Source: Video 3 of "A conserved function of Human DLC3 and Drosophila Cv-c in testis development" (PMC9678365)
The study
The authors ask whether Cv-c, the Drosophila counterpart of the human RhoGAP protein DLC3, is needed in the embryonic gonad, using cv-c mutants and fly or human protein variants. The human gene is suspected in 46,XY gonadal dysgenesis.

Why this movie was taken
It is part of the live imaging of gonad formation in mutants. It shows selected confocal planes from the recording used for Video 2: the testis of a living Drosophila embryo homozygous for cv-c C524, a nonsense allele giving a truncated protein without the GAP and StART domains. Germ cells carry nos-nod::GFP (a microtubule-binding GFP fusion); male-specific somatic gonadal precursors carry six-moe::GFP (an actin-binding GFP fusion). Both are green, so colour alone does not separate them. Single panel; the yellow asterisk marks one germ cell. Video 2 runs from embryonic stage 14 to 16; the part covered here, frame interval and scale are not stated. Many file frames are repeats (about 52 distinct of 569).

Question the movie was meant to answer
How do the position and shape of individual germ cells, including the marked one, behave over time in a testis lacking normal Cv-c?

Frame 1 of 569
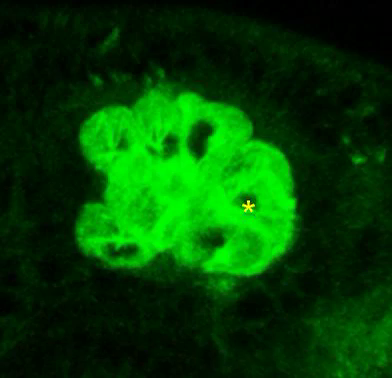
This is an embryonic testis, in which somatic gonadal precursors normally gather the germ cells, extend processes between them and wrap each one, so that the gonad compacts into a rounded, enclosed organ (PMC3530444). In males, male-specific precursors join at the posterior end (PMC2148063). Wrapping depends on adhesion and a controlled actin cortex. Cv-c is a RhoGAP that switches Rho1 off (PMC5854602) and so would limit actomyosin contraction. The truncated C524 protein lacks the GAP domain, so the movie tests whether germ cells stay in place without that brake.

In the longer recording of this same testis (Video 2), the gonad has already compacted into a smooth oval, so the movie starts as that form is being lost. The germ cells are still one coherent mass, but several rounded cells bulge outward with clefts between them, as if the somatic covering were uneven or weak there. That last step is a guess, because most somatic cells carry no label. Fine streaks inside some bulging cells are probably microtubules carrying Nod::GFP, and the dark ovals may be nuclei or unlabelled cells between them. The marked germ cell lies within the mass, near a smoother, bright margin. Some of that brightness may be Moe::GFP in male-specific precursors, but the shared label prevents certainty. No germ cell is clearly detached in this plane, although Video 2 shows one already protruding from the opposite side at another depth.

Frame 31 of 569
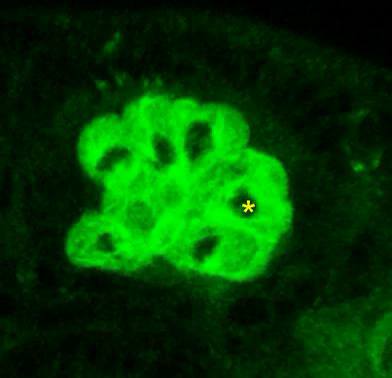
The germ cells of the mutant testis are reshaping at its edge, so the form it had reached by compaction is not held smoothly. The cells stay in contact as one mass, but those at the edge shift and change shape, and the clefts between the bulging cells persist. The clearest change is in the lobe at the edge opposite the marked cell: a rounded outline has become longer and more tapered, reaching further into the surrounding tissue while its base stays attached. This could be a germ cell moving actively, or one squeezed outward where somatic wrapping is weak; a slight change in focal plane could add to the effect.

The dark ovals now look like crescents or irregular wedges, yet most lobes hold one within a rim of signal. They are therefore more probably nuclei or other microtubule-poor regions inside germ cells than gaps between them, though unlabelled somatic cells are not excluded. Fainter, round discs deeper in the mass could be nuclei seen through more labelled material. The marked cell stays within the mass, its own dark region beside the asterisk, and no cell has detached in this plane.

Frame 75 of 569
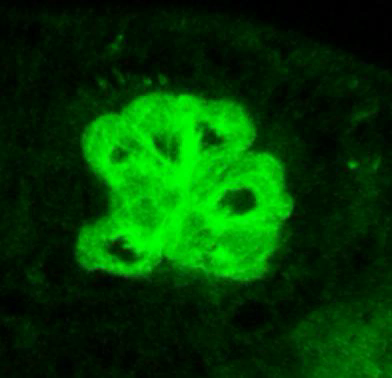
The mutant testis keeps losing its rounded form: its germ cells go on changing shape within the same lobed mass, and the cleft between the marked cell's lobe and the neighbouring lobe has deepened. The edge cell that had tapered outward has partly drawn back and rounded up, so that protrusion was reversible rather than a first step of escape. Fluctuating cortical tension or brief motility could explain this, as could loose somatic support.

The dark patches still lie one to a lobe, each within a rim of signal, and fine strands cross some of them. They could be nuclei or other regions poor in microtubules; their irregular outlines leave this open, and focal shifts could alter their size. Nod::GFP streaks now converge on brighter seams between lobes, probably microtubule bundles near closely apposed germ cells. The asterisk disappears partway through this interval, but the dark region beneath it can be followed from image to image, so the marked cell is still identifiable at the margin. Its dark region has enlarged, and a tiny nub appears on its outer edge. Nothing has detached.

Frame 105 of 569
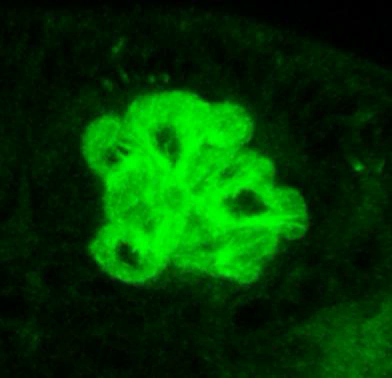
The germ cells of the mutant testis keep pushing outward individually instead of being held under a common smooth surface. The lobe with the largest dark region, probably the cell that carried the asterisk, extends most: a small nub at its outer edge first broadens into a bulge, then rounds into a knob with a narrower base. Its dark region becomes a wedge pointing toward the knob, and Nod::GFP streaks run into it, probably microtubules continuous with the cell body. That favours cytoplasm flowing into a large protrusion, driven by cortical contraction or escaping through a weak spot in the somatic cover. A neighbouring germ cell entering the plane could look similar.

Elsewhere, the elongated lobe across the mass shortens and rounds up, again showing reversible shape change. The next lobe along that side bulges from a narrower base but stays attached. One lobe's dark region disappears, probably through a focal shift. No germ cell has detached.

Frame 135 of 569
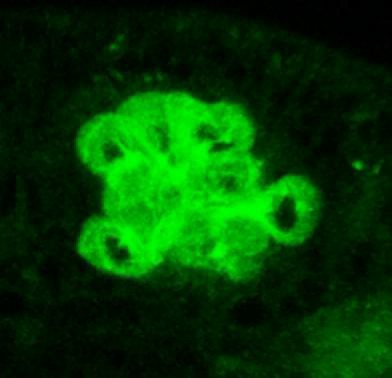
The germ cell that probably carried the asterisk is shifting its body out of the mutant testis, not just extending a protrusion. Its dark region, until now at the base of the knob, elongates into the knob with Nod::GFP strands crossing its inner end, then becomes a compact oval ringed by signal. This transfer favours one cell moving through its own protrusion and weakens my alternative of a neighbour entering the plane, though a focal shift may contribute.

Behind it, a bright, tapering neck still ties the cell to the mass. It probably contains bundled microtubules, perhaps with some somatic Moe::GFP. Rear contraction pushing the contents forward, active migration or a gap in the somatic cover could each explain the exit.

The small adjacent lobe shrinks back almost flush as the knob enlarges, so germ cells are not simply being expelled together. The mass remains lobed, and no cell has detached.

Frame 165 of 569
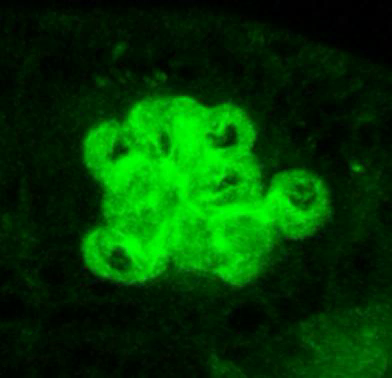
The escaping germ cell has now brought most of its body outside the mutant testis and is rounding up, yet it remains tethered. Its outer part becomes nearly spherical, as expected when cortical tension acts on a cell freed from close neighbours, while the broad tapering neck shortens into a narrow bridge. Behind the bridge, a bright band continues along the border of the adjacent germ cell. This could be the cell's trailing process with bundled microtubules, or a seam between neighbours with some somatic Moe::GFP. The cell moves outward only slightly, so the main change is in shape, not distance.

Its dark oval becomes a rounder, fainter disc crossed by strands. That fits a nucleus relaxing after its passage, although a focal shift could also reveal strands lying over it. In another edge germ cell, two dark patches join around a bright centre and then form a crescent, supporting one irregular compartment within that cell. Other lobes round up in place, so in this plane only one cell is leaving. It is not the only one in the testis: at the same stage of Video 2, another germ cell stands out from the opposite side at a different depth.

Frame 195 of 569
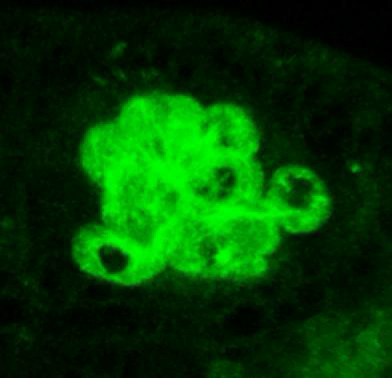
The escaping germ cell is still tethered, but its link to the mutant testis has thinned to a fine strand at one side of its rounded body. The strand runs straight into the bright band beside the adjacent germ cell. The band may therefore hold the cell's trailing process with bundled microtubules, but it also follows the edge of that neighbour, so part of it could be the neighbour's border or somatic Moe::GFP. The cell barely moves farther, so its tail is narrowing without clear migration. Its dark region is larger and darker again, so the fading I read as nuclear relaxation was probably a focal shift.

Across the mass, the germ cell that earlier tapered outward and drew back bulges again; I will call it the second bulging cell. A blunt knob forms beyond a slight waist, and the dark region stretches into a point toward it. The waist then disappears and the cell rounds up, its front remaining slightly farther out. This resembles the first cell's early protrusion and suggests that more than one germ cell is poorly restrained, perhaps through weak somatic wrapping, but this cell keeps a broad attachment.

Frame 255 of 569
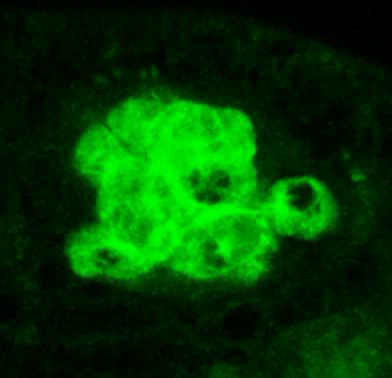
The escaping germ cell has stalled just outside the mutant testis, held by its tether. It shifts sideways and only slightly outward, while the strand stays continuous with the bright band beside its neighbour. As the cell moves, the strand's attachment swings from one side of the body to the middle of its inner face and dims near the cell. A pliable trailing process, probably with bundled microtubules, would behave this way, although focus could explain the dimming.

The second bulging germ cell does not follow it out. It flattens and its front advances slightly, but its base stays broad. Its dark region shrinks and is crossed by Nod::GFP strands. In the germ cell nearest the tether, such strands repeatedly redivide the dark region, so moving microtubules around or over it, as well as focal shifts, probably shape these patches.

At another edge, a sharp, narrow dark cleft now separates two germ cells, suggesting local loosening of contact, whereas the lobes nearer the tether merge into a smoother outline. Cohesion therefore varies around the gonad.

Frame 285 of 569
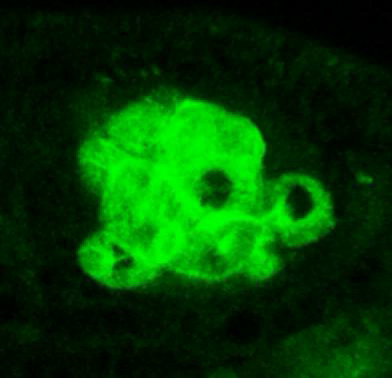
The escaping germ cell stays beside the mutant testis, neither leaving nor being pulled back in. Its body hardly moves, but its tether looks shorter and thicker, and the gap to the mass narrows slightly as the gonad edge bulges toward it. The link therefore probably still restrains the cell, and its earlier thinning did not lead steadily to detachment.

The second bulging germ cell draws its front back and rounds up on its broad base, again showing that protrusions can reverse, as fluctuating cortical tension would allow. Near the tether, a small bump becomes a distinct rounded knob: a new bulge, or part of a cell entering the focal plane.

The sharp cleft I read as loosened contact fades, then returns only as a faint, broken line, so changing focus may explain it. In the germ cell beside the tether, the strand-divided dark region becomes almost circular, favouring one compartment, probably the nucleus, previously crossed by microtubules.

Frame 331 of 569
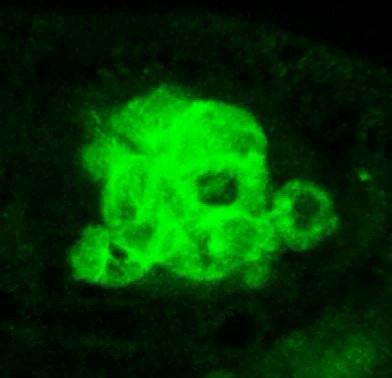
The escaping germ cell remains held beside the mutant testis. Its tether first stretches into a thin strand running into the bright band beside its neighbour, then looks shorter and thicker again while the body barely moves. Its link therefore fluctuates without the cell leaving or being drawn back, although focus may add to the apparent thickening.

The second bulging germ cell is still changing shape actively. Nod::GFP streaks, probably microtubules, fan from its dark region toward its front; the cell briefly extends a pointed corner, then becomes blunt again. This suggests a short-lived protrusion, with no net exit.

On the same side of the gonad, two germ cells separate into distinct lobes with an open notch, which narrows and then returns as a slit. I was too ready to attribute this cleft to focus: loose, varying contact now seems likelier.

In the germ cell beside the tether, strands recross the dark region and its outline becomes squarer, so its identity as a nucleus remains uncertain.

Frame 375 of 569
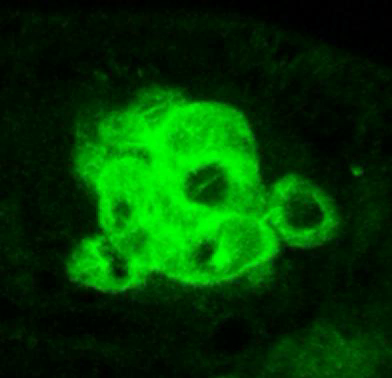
The mutant testis holds its escaping germ cell outside without reabsorbing it. The tether stretches while the cell draws its outer side into a blunt point; the cell then rounds up, and finally tapers outward again as the link shortens to a fine strand, with little net movement. This favours repeated changes in cortical tension around a persistent attachment over steady migration.

The second bulging cell also makes no net exit. Its dark region becomes round, is broken up by a star of Nod::GFP streaks, then reappears as an irregular strip toward the mass, probably as microtubules and focus shift. Farther along that side, a curved dark cleft now caps a rounded germ cell, again suggesting loose contact.

In the cell beside the tether, the dark region rounds up and clears, then gains one straight strand while its outline stays round. This again favours a nucleus with microtubules passing over it. The small knob near the tether fades as a smooth bright margin appears, so it retracted or left the focal plane.

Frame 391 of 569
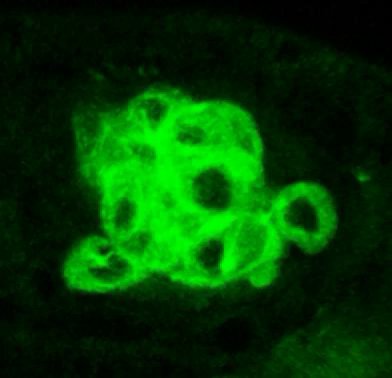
The escaping germ cell keeps reshaping against the mutant testis without leaving or re-entering. Its outward point is gone and it now bulges sideways, away from the tether, while its inner face sits closer to the gonad. The link is reduced to a short bridge at the end of the bright band beside its neighbour. Changing cortical tension around a persistent attachment still fits best.

The second bulging cell lengthens into a smooth oval with a tapered connection to the mass, and a branched strand, probably microtubules, divides its dark region.

Elsewhere, several germ cells at once show a dark compartment ringed by signal, so the focal plane has probably moved. One compartment per cell supports nuclei, as does the cell beside the tether, whose dark region stays round after losing its strand. The curved cleft is replaced by a small enclosed oval, weakening my loose-contact reading there. The small knob near the tether is sharp again, so its fading was probably defocus rather than retraction.

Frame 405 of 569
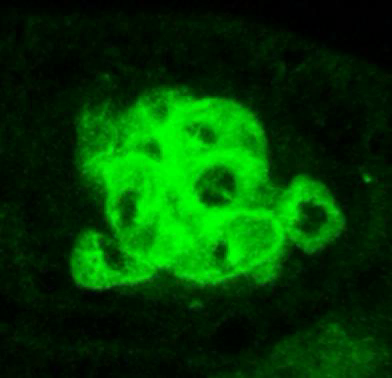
The escaping germ cell is still held against the mutant testis, but it changes from a rounded body into an angular one. Its inner face broadens toward the gonad, and the short bridge is no longer distinct. Uneven cortical tension or renewed contact with a neighbour could explain this. Its dark region also shrinks and becomes ragged, so a focal shift probably contributes. It makes little net movement relative to the gonad.

The second bulging cell becomes blunt and squarer, keeping a tapered connection at one side. Its branched strand is gone, and a dark strip now lies along its gonad-facing side, almost reaching the outside notch. This could be a displaced nucleus or a gap opening as the cell peels away; only the second would mean weaker attachment.

The bright band near the tether now curves around a rounded neighbouring body, so it is mainly that body's border rather than the escaping cell's tail. It lies at the end of the gonad where, in the control (Video 1), a bright cap that is probably the male-specific precursors sits. The border may therefore carry Moe::GFP, with the body either a group of these precursors or a germ cell they cover. A strand again crosses the large round dark region, which keeps its shape, as expected for microtubules over a nucleus.

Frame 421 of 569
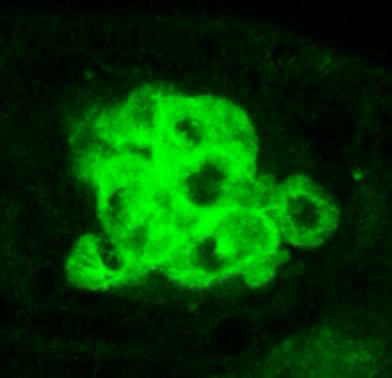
The escaping germ cell relaxes from its angular shape back into a rounded one, still beside the mutant testis. A short, fine strand again joins its inner face to the bright border of the neighbouring germ cell, so the tether probably persisted while it was indistinct. The gonad shifts slightly and the cell shifts with it, as expected if they remain linked. Repeated rounding without net exit still favours fluctuating cortical tension.

In the second bulging cell, the dark strip becomes an oval with a thin rim of signal on its notch side and a strand across it. This favours a displaced nucleus over the opening gap I considered. Nod::GFP streaks, probably microtubules, fan from it toward the cell's outer edge.

Near the tether, the small knob stands out more clearly and a blunt finger now projects beside it, either a new protrusion or one entering focus. The large dark region loses its strand but becomes notched, so roundness alone cannot identify it as a nucleus.

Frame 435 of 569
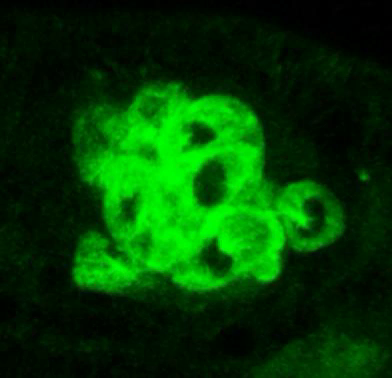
The escaping germ cell still neither leaves nor re-enters the mutant testis, but its interior is reorganised along the line of the tether. A bright wedge of Nod::GFP now runs from the gonad-facing side, where the fine strand joined, into the cell and indents its dark region into a crescent. A microtubule bundle anchored near the attachment could do this, pressing on or overlying the nucleus. Its small displacement matches that of the whole gonad, so it is not migrating.

The second bulging cell becomes squarer again. Its fan of streaks gives way to a mottled texture, and its dark oval narrows to a slit opening toward the outside notch, with a bright band joining its base to the mass. This revives the gap I had discounted in favour of a displaced nucleus, although the cell stays attached.

Near the tether, the blunt finger is gone and the knob sits closer to the margin, suggesting retraction. However, dark regions change in several cells at once, so a focal shift probably contributes.

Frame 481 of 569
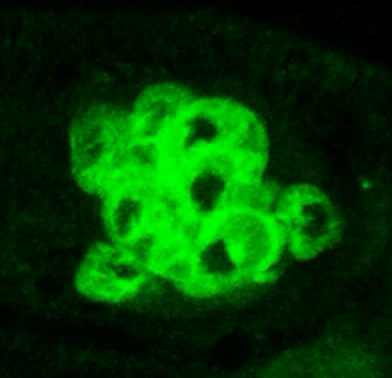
The second bulging germ cell rounds up on its attachment instead of peeling away from the mutant testis. Its square body becomes a blunt oval, and a continuous rim of signal appears between its dark slit and the outside notch. The slit is thus enclosed within the cell, so I should drop the opening gap I revived and return to a displaced nucleus. Nod::GFP strands first cross this region, then curve around it as it shrinks toward the gonad side, probably microtubules bending around the nucleus as the cell rounds, though focus may contribute.

The escaping germ cell stays beside the gonad. Its bright wedge disappears early, leaving a broad oval dark region, so that bundle was transient or left the plane. The cell later narrows to a blunt outer point, while a short bridge still links it to its neighbour's bright border; its small displacement again matches the gonad's. The knob near the tether gradually flattens into the margin, which favours retraction. No germ cell detaches.

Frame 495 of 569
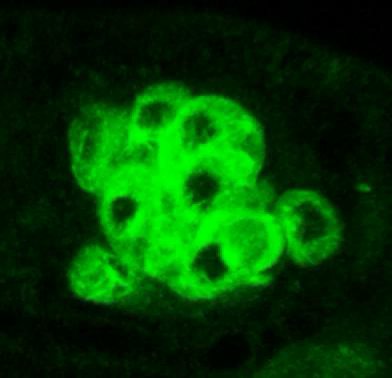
The escaping germ cell rounds up again beside the mutant testis: its blunt outer point is gone, and a smooth rim of Nod::GFP surrounds a broad dark region. The distinct bridge gives way to close apposition between the cell's inner face and its neighbour's bright border. The tether may have shortened or left the plane. The cell neither re-enters nor moves clearly away, so repeated rounding at a persistent contact, probably driven by cortical tension, still fits.

The second bulging cell also becomes rounder and shifts slightly outward, deepening the notch beside it. A mesh of streaks, probably microtubules, now fills its body, while its dark slit narrows to an oblique line along the gonad-facing side. I dropped the gap too firmly: this line could be a cell boundary, although a displaced nucleus leaving focus remains possible. Its base is still in contact.

Two other edge cells now show clear, round dark regions, as expected for nuclei coming into focus, so part of these internal changes is probably a shift in depth.

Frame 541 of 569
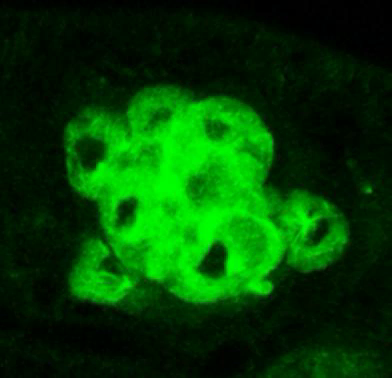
The escaping germ cell reorganises its microtubules while staying beside the mutant testis. Nod::GFP streaks enter its dark region from the gonad-facing side, then gather into a bright focus with strands radiating through the cell, leaving the dark region as a smaller oval on the far side. This looks like an aster around a centrosome beside the nucleus. In earlier, migrating Drosophila germ cells, Nod::GFP marks microtubule minus ends, which gather with the centrosome at the cell's rear (PMC9473612); a focus on the gonad-facing side would be the rear of a cell heading out. The wedge I attributed to a bundle anchored at the attachment may have been this same structure. The cell shifts outward by less than a tenth of its diameter, so it has hardly moved away.

The second bulging cell changes from round to triangular, then blunt. Its streaks fan from its gonad-facing corner, where it still contacts the mass. A compact dark compartment first appears inside the cell, beside a separate dark line running in from the notch; later a dark patch again lies against that line. Both a displaced nucleus and a cell boundary are therefore probably present.

The knob near the tether is distinct again, so its flattening was not lasting retraction. The central cell's dark region fades as an edge cell's clears, indicating some focal shift.

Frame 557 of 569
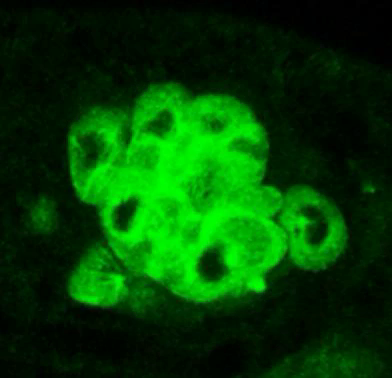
The escaping germ cell stays just outside the mutant testis, but its microtubules have rearranged again. The radiating Nod::GFP strands are mostly gone, leaving a compact bright focus that indents a larger dark region into a C-shape. A centrosome-linked aster lying against the nucleus still fits, although a small shift in depth would also hide its rays. A thin dark line now separates much of the cell from its neighbour's bright border, so the close apposition I described was not a merger. Remaining contact is probably near a newly distinct rounded lobe, which has bulged outward or come into focus.

In the second bulging cell, the boundary line from the notch now runs along most of the gonad-facing side, with Nod::GFP streaks running toward it, while the dark patch inside the cell has nearly faded. This supports a cell boundary that is separate from the nucleus, but the cell still abuts the mass at its inner corner.

Elsewhere, the cleft between two edge germ cells becomes darker and one pushes slightly outward, so the gonad remains lobed and does not recover a smooth outline.

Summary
In an embryonic testis, somatic precursors normally wrap the germ cells and compact them into a rounded organ. Cv-c, as a RhoGAP, would limit Rho1-driven contraction. In the longer recording of this testis (Video 2), the gonad does compact into a smooth oval and only later becomes lobed; this movie covers the time when germ cells come out. It holds about 38 distinct time points (times below are file frames, since no interval is given). The testis stayed lobed throughout. Its edge germ cells first bulged and retracted reversibly (frames 1–75). The marked germ cell then formed a knob (75–105), moved its dark, probably nuclear, region into it (105–135) and rounded up outside the mass on a narrowing bridge (135–195). From 195 to 557 it kept changing shape beside the gonad, drifting outward from the gonad's centre by only about a quarter of its own diameter while the gonad's section also widened. The bridge thinned, thickened and became indistinct, and by 557 a dark line separated much of the cell from its bright-bordered neighbour. A second germ cell tapered outward early (15–31), drew back, bulged again at about 180, and by the end was joined to the mass only at one corner. Weak wrapping, cortical contraction and active motility all remain possible causes, because neither force nor most of the somatic cover was visible.

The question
The movie answers much of it. Individual germ cells do not hold a stable position or shape: the marked one leaves the mass (105, 135, 165) and then stays close outside it (195–557), mostly rounded but at times pointed or angular (345, 375, 405, 480). The asterisk disappears after frame 59, but the dark region beneath it can be followed image by image into the knob, so its identity is fairly secure. A second cell becomes largely set apart by a cleft (540, 557), while most germ cells stay clustered. Exit is not unique to the marked cell: Video 2 shows another germ cell protruding from the opposite side, at another depth, during the whole period. Complete detachment is not shown here, but later in Video 2 a gap appears between the marked cell and the gonad even in a view that seems to stack several depths. The control testis in Video 1 compacts, keeps a smooth oval outline and shows no germ cell outside. With one mutant and one control testis and a shared GFP, the movies fit a need for Cv-c in keeping germ cells inside but cannot show in which cell type it acts.

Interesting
1. The escaped germ cell's Nod::GFP forms a wedge (435), a radiating focus (541) and a compact focus indenting the dark region (557), always on or near the gonad-facing side. In earlier, migrating germ cells, Nod::GFP minus ends and the centrosome lie at the cell's rear (PMC9473612), so this could be a centrosomal aster in a cell still polarised outward. Confidence is moderate to low, because depth shifts. Test: image centrosome, nuclear and microtubule markers in full z-stacks, with a front marker such as cortical actin flow.

2. A bright border curves around the rounded body beside the tether (405–557), while the escaped cell has no equally bright border. In the control, a bright cap, probably of male-specific precursors, lies at this end of the gonad, and in Video 2 the region around this body becomes brighter than the rest of the mutant gonad by the end of this movie and stays so. It may be Moe::GFP in precursors that cover one cell but not the other, or the body may be precursors themselves. Confidence is low to moderate, because dense microtubules could look alike. Test: label soma and germ cells in different colours, then restore Cv-c in each separately.

3. The escaped cell stalls within about one cell diameter for most of the movie. Residual adhesion may hold it, or surrounding tissue may block it; the later gap in Video 2 suggests that an attachment can be lost without the cell travelling far, which favours blocking or a cell with little motility. I am fairly sure of the stall, not of its cause. Test: cut the bridge with a laser and measure recoil, alongside E-cadherin imaging.

